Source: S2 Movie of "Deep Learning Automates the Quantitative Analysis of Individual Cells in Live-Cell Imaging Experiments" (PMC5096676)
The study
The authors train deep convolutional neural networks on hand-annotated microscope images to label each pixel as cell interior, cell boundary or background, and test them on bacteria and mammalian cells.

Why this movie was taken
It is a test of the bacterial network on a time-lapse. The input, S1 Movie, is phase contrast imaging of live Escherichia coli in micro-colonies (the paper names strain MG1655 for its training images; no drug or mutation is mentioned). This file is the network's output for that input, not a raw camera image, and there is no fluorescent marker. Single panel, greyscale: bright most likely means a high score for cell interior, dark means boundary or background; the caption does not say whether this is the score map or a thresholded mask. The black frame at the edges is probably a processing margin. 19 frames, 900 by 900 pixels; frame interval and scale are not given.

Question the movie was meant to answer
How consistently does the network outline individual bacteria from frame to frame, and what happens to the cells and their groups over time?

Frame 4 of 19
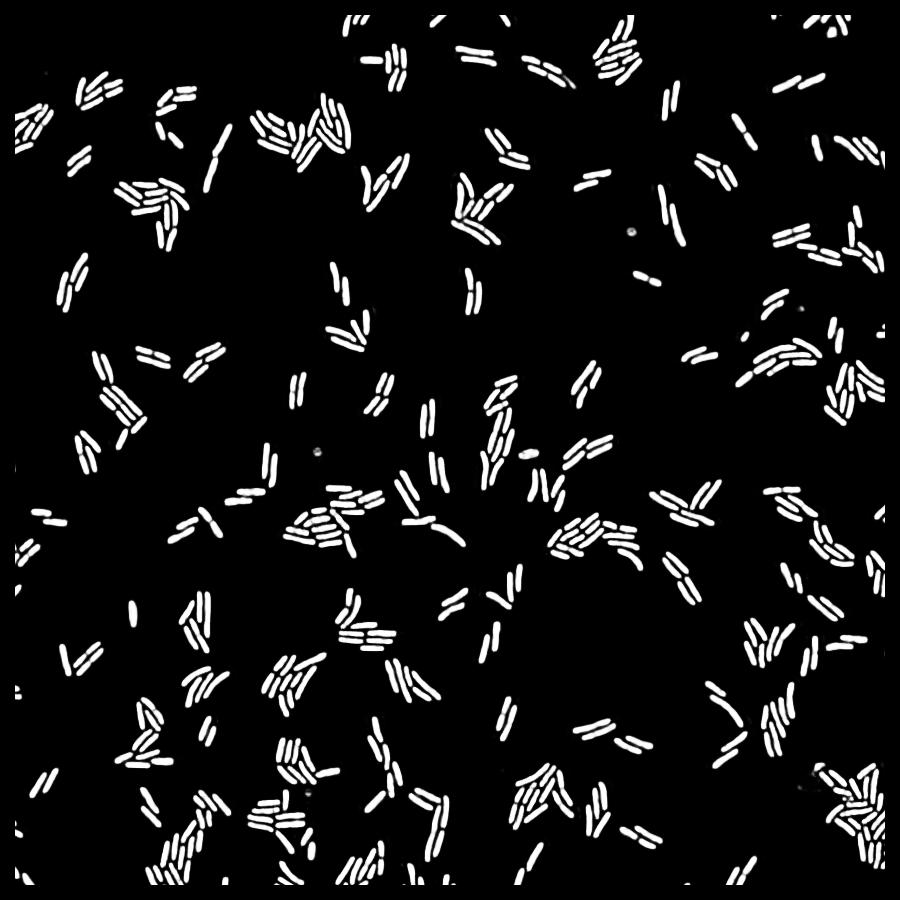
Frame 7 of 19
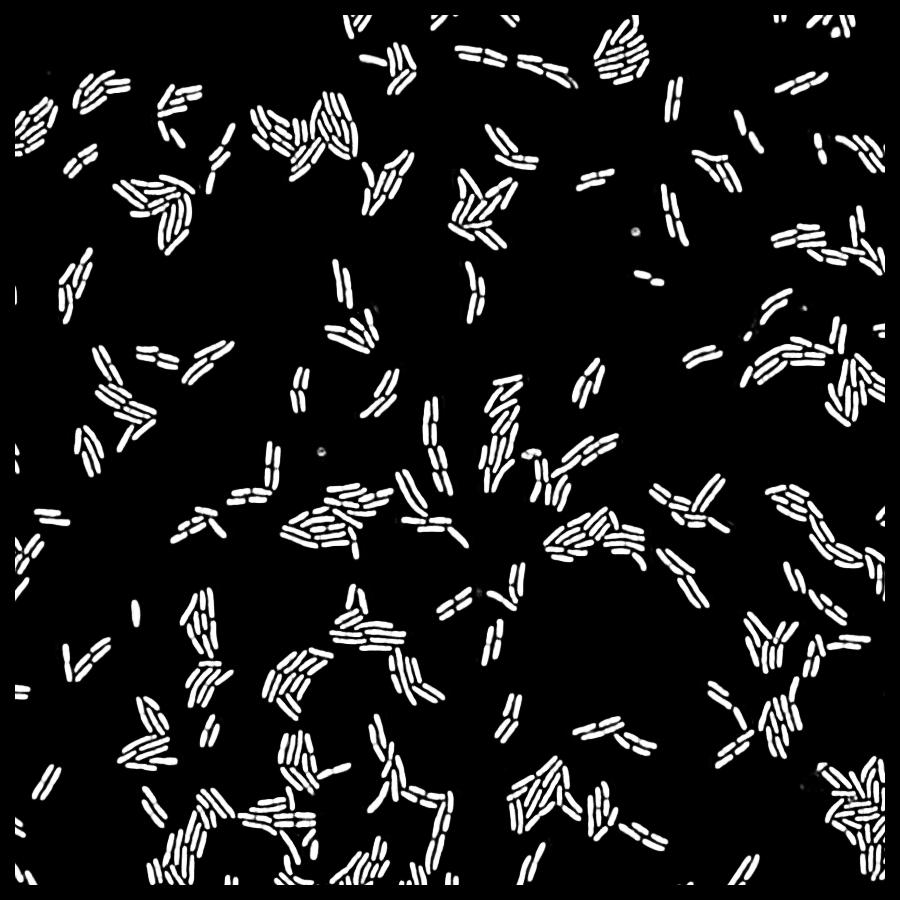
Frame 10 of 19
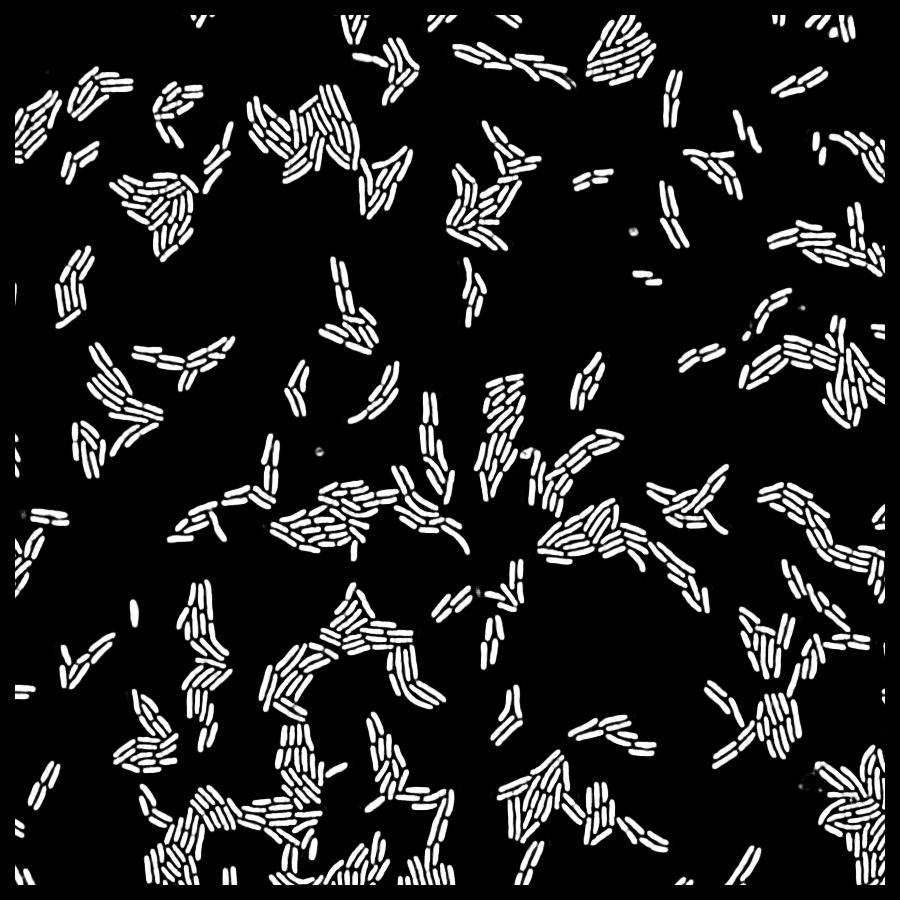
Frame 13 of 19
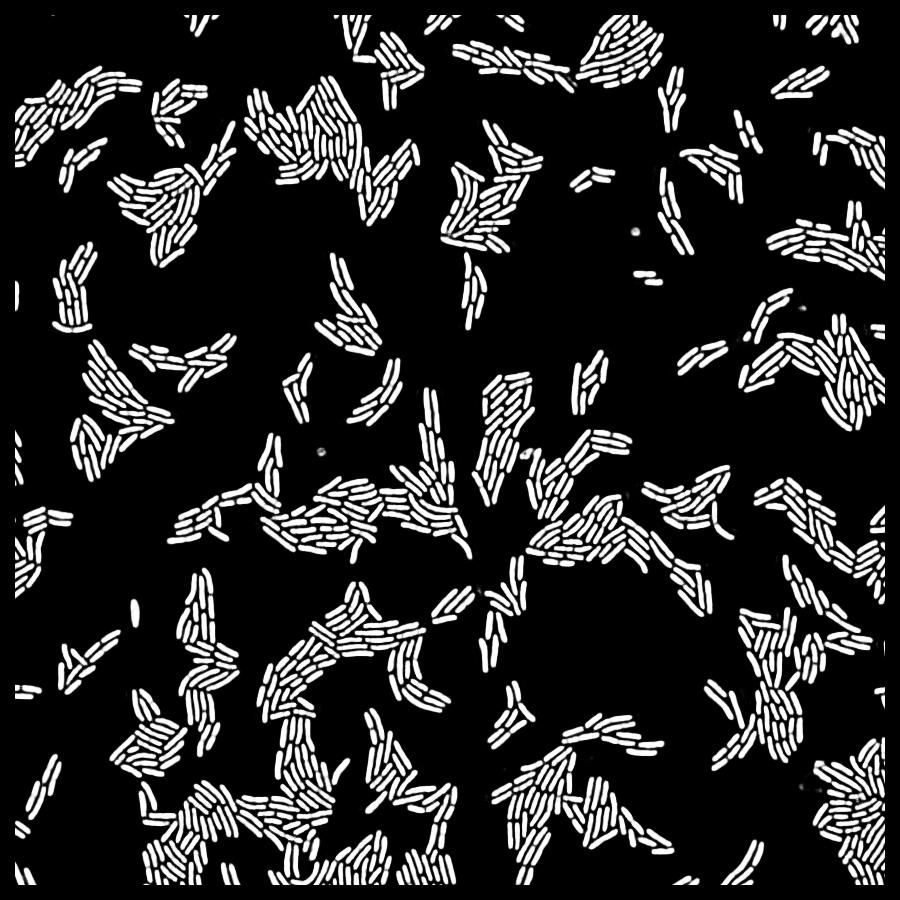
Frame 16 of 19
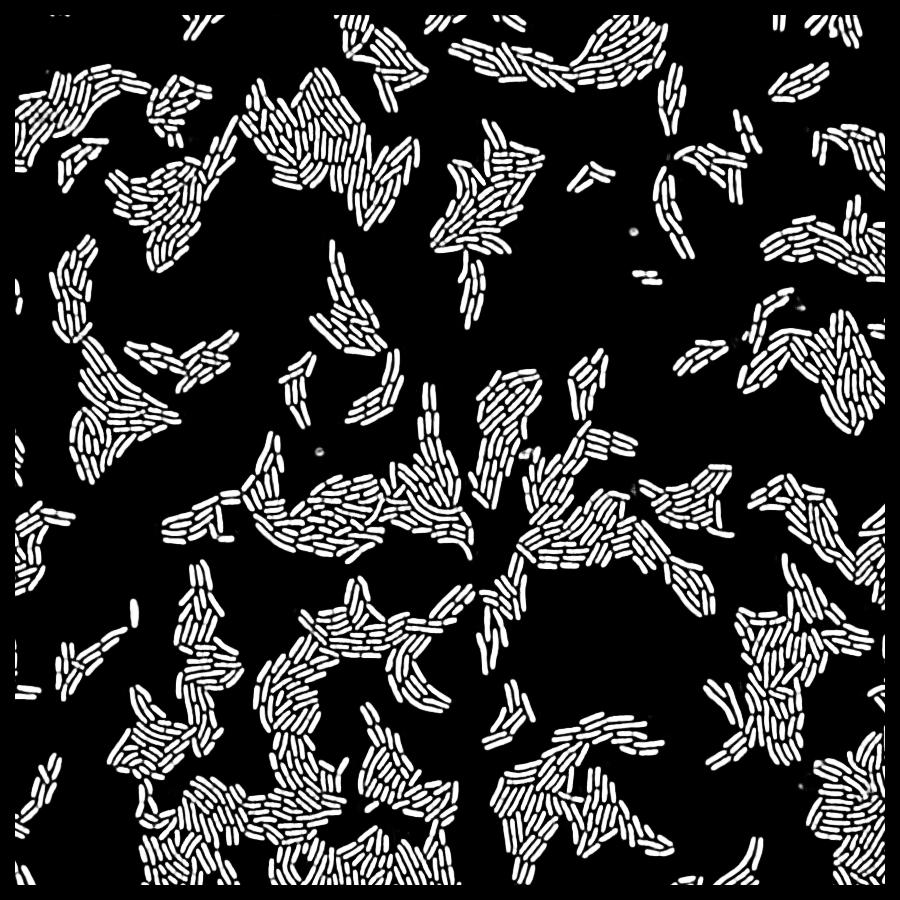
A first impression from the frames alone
Elongation slows before division, so the bacteria shrink over about one generation. The cells first lengthen on average (about 3.6 to 3.9 µm by frame 4), then shorten to about 3.3 µm by frame 19. Over the same period elongation falls from about 1.7 to 1.1 doublings per hour, while cell number still rises by about a quarter in the last interval (measurements from the earlier notes). Known from culture: E. coli committed to division keep dividing while growth slows, and end up smaller. What deserves a second look is that open-area rods slow too, before the surface is full, which points (inference) to a shared limit such as oxygen, nutrient, temperature or light dose rather than contact. Part of the shortening could be false midcell boundaries in dense sheets.

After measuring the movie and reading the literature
Bacteria slow growth before division and shrink
In one 90-minute movie of E. coli micro-colonies, most families of cells lengthen more and more slowly while division keeps close to its old pace, so the cells get shorter; the slowing is weaker where neighbours are few and is not shown for the most isolated cells.

Not established: the cause, any repeat in a second field, and slowing of the most isolated cells. Among founders with at most one neighbour, only 9 of 13 lineages slow, with a late-to-mid ratio of 0.96 (0.79-1.14). The reader's claim that open-area rods slow is therefore kept only for cells with few neighbours: 53 of 65 lineages with at most three, ratio 0.77.

What is seen is clear for the field as a whole. In 255 of 293 lineages the cells lengthen more slowly at the end than midway. Elongation starts near 1.6 doublings per hour and ends at 0.96. Number lags length at first (1.07 against 1.60 per hour), keeps pace with it in the middle, then outruns it (1.70 against 1.22, then 1.36 against 1.04). That accounts for the early lengthening and the later shrinkage. Late daughters divide shorter than their mothers in 292 of 371 cases, against 53 of 92 early.

The shortening is not made by the network. Of 1,246 splits almost all have a bright gap in the phase movie, and 14 of 1,138 re-merge. Length measured on the phase image agrees with the mask to 0.05 µm throughout and falls in sparse cells too. Apparent thinning is left out, because contrast drifts.

Is the limit shared or local? Both, as far as the data go. Low-density cells slow by about a quarter, but slowing is stronger with more neighbours, and late in the movie dense cells and colony interiors lag, a pattern absent early. Depletion of nutrient or oxygen on an unperfused pad fits; this is inference.

Division timing looks steady by an estimate that allows for unfinished cycles, near 35 min. A strict timer is not shown: cohorts followed long enough lose only from 2.10 to 1.81 µm of added length, and later ones are cut off by the end of the movie.

The paper gives medium, pad and interval and plots raw traces and pooled rates, without stating the trend. The nearest work is theory predicting that division is favoured over growth after a downshift; batch cultures show the same rise and fall in size. Another pad study in richer medium saw steady growth until a second layer formed. This is a new case of known reductive division. Its use is a caution that growth statistics pooled over this movie mix changing states.

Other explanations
1. False midcell boundaries: rejected as main cause, likelihood about 3%. Of 1,246 splits, at most 2% in any frame have a phase gap no brighter than the undivided 90th percentile; 14 of 1,138 re-merge. Limit: very recent or incomplete septa that the network calls early would still pass.
2. Mask or focus drift: about 3% as the cause of shortening. For it: mask width falls 7.0 to 5.8 px, sharpness and cell grey level drift, frame 1 is softest. Against: phase-only length agrees to 0.05 µm throughout, and centroid-only expansion in clustered cells falls from about 1.1 to 0.63/h. The phase length starts from the mask's centre and axis, so it is not fully independent. Width loss is not interpreted.
3. Contact or crowding alone: about 10%. For it: gradient with neighbourhood and the 9-of-13 result. Against: low-density cells and 53 of 65 sparse founders slow.
4. Partial synchrony: contributes to the wobble (dividing fraction 0.047 to 0.115); does not explain falling division length.
5. Light, cooling, drying: not testable here. 20 ms exposures every 5 min at 37 °C make light unlikely (inference).
6. Growth out of plane: no second layer seen in sampled frames.
7. Wrong time labels: unequal true intervals would change both growth and division rates, not cell size (inference).

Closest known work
Nearest: PMC10163005 (opened), theory for E. coli: division delayed after an upshift, favoured over growth after a downshift, added volume falls fast. Same signs; differs as a model with imposed shifts that also predicts a shortened interdivision time, which I do not establish.
PMC13018629 (opened): E. coli in batch culture including M9 plus casamino acids; volume rises after resuspension and falls as growth slows; fresh medium prevents it. Same size arc; no lineages, no pad.
PMC4208374 (opened): E. coli under LB-agarose; exponential area growth with no sign of nutrient limitation until a second layer forms. Differs: growth slows here without a visible second layer.
PMC9719910 (opened): growth rate reacts at once to fresh or spent medium; size not followed in passages read.
PMC8797229 (opened) and PMC6077223 (opened): pad or microcolony tracking; no such trend in passages read, the latter warning of non-steady data. PMC2377270 and PMC10793411 (opened): less close.
Left as new: only the lineage-level record of this known behaviour in one unperfused micro-colony field, with its neighbourhood dependence.

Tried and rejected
Phase-only colony footprint: failed, rates jumped between -0.3 and 1.4/h as halo changed; replaced by centroid expansion and phase pole-to-pole length.
Late colonies under 700 px at 0.33/h (13 links): survivors that stayed small by growing slowly; replaced by founder cohorts.
The earlier pooled figure for the most isolated founders, 1.48 to 0.86/h over 11 lineages, disagrees with the per-founder test (9 of 13, ratio 0.96); the set is too small, and I treat isolated cells as unresolved.
My first claim that cycle time stays flat while added length falls by a third was too strong: late birth cohorts are truncated (1.55 and 1.40 µm, cycles 33 and 29 min), and early division groups can only contain short cycles. Grouped by division frame, added length 2.0 to 1.4 µm (811 cycles) mixes ages. Division chance of cells over 5 µm falls late (0.50 to 0.29 at 5-5.5 µm, 34 late cells), which is against a simple shift to smaller size in all cells. Division length differs little with density (4.23 sparse, 4.08 dense), although growth does.
Searches for reductive division in microperfusion and for lineage growth cycles gave no direct hit. Burnt-in labels may perturb registration by a pixel or two.

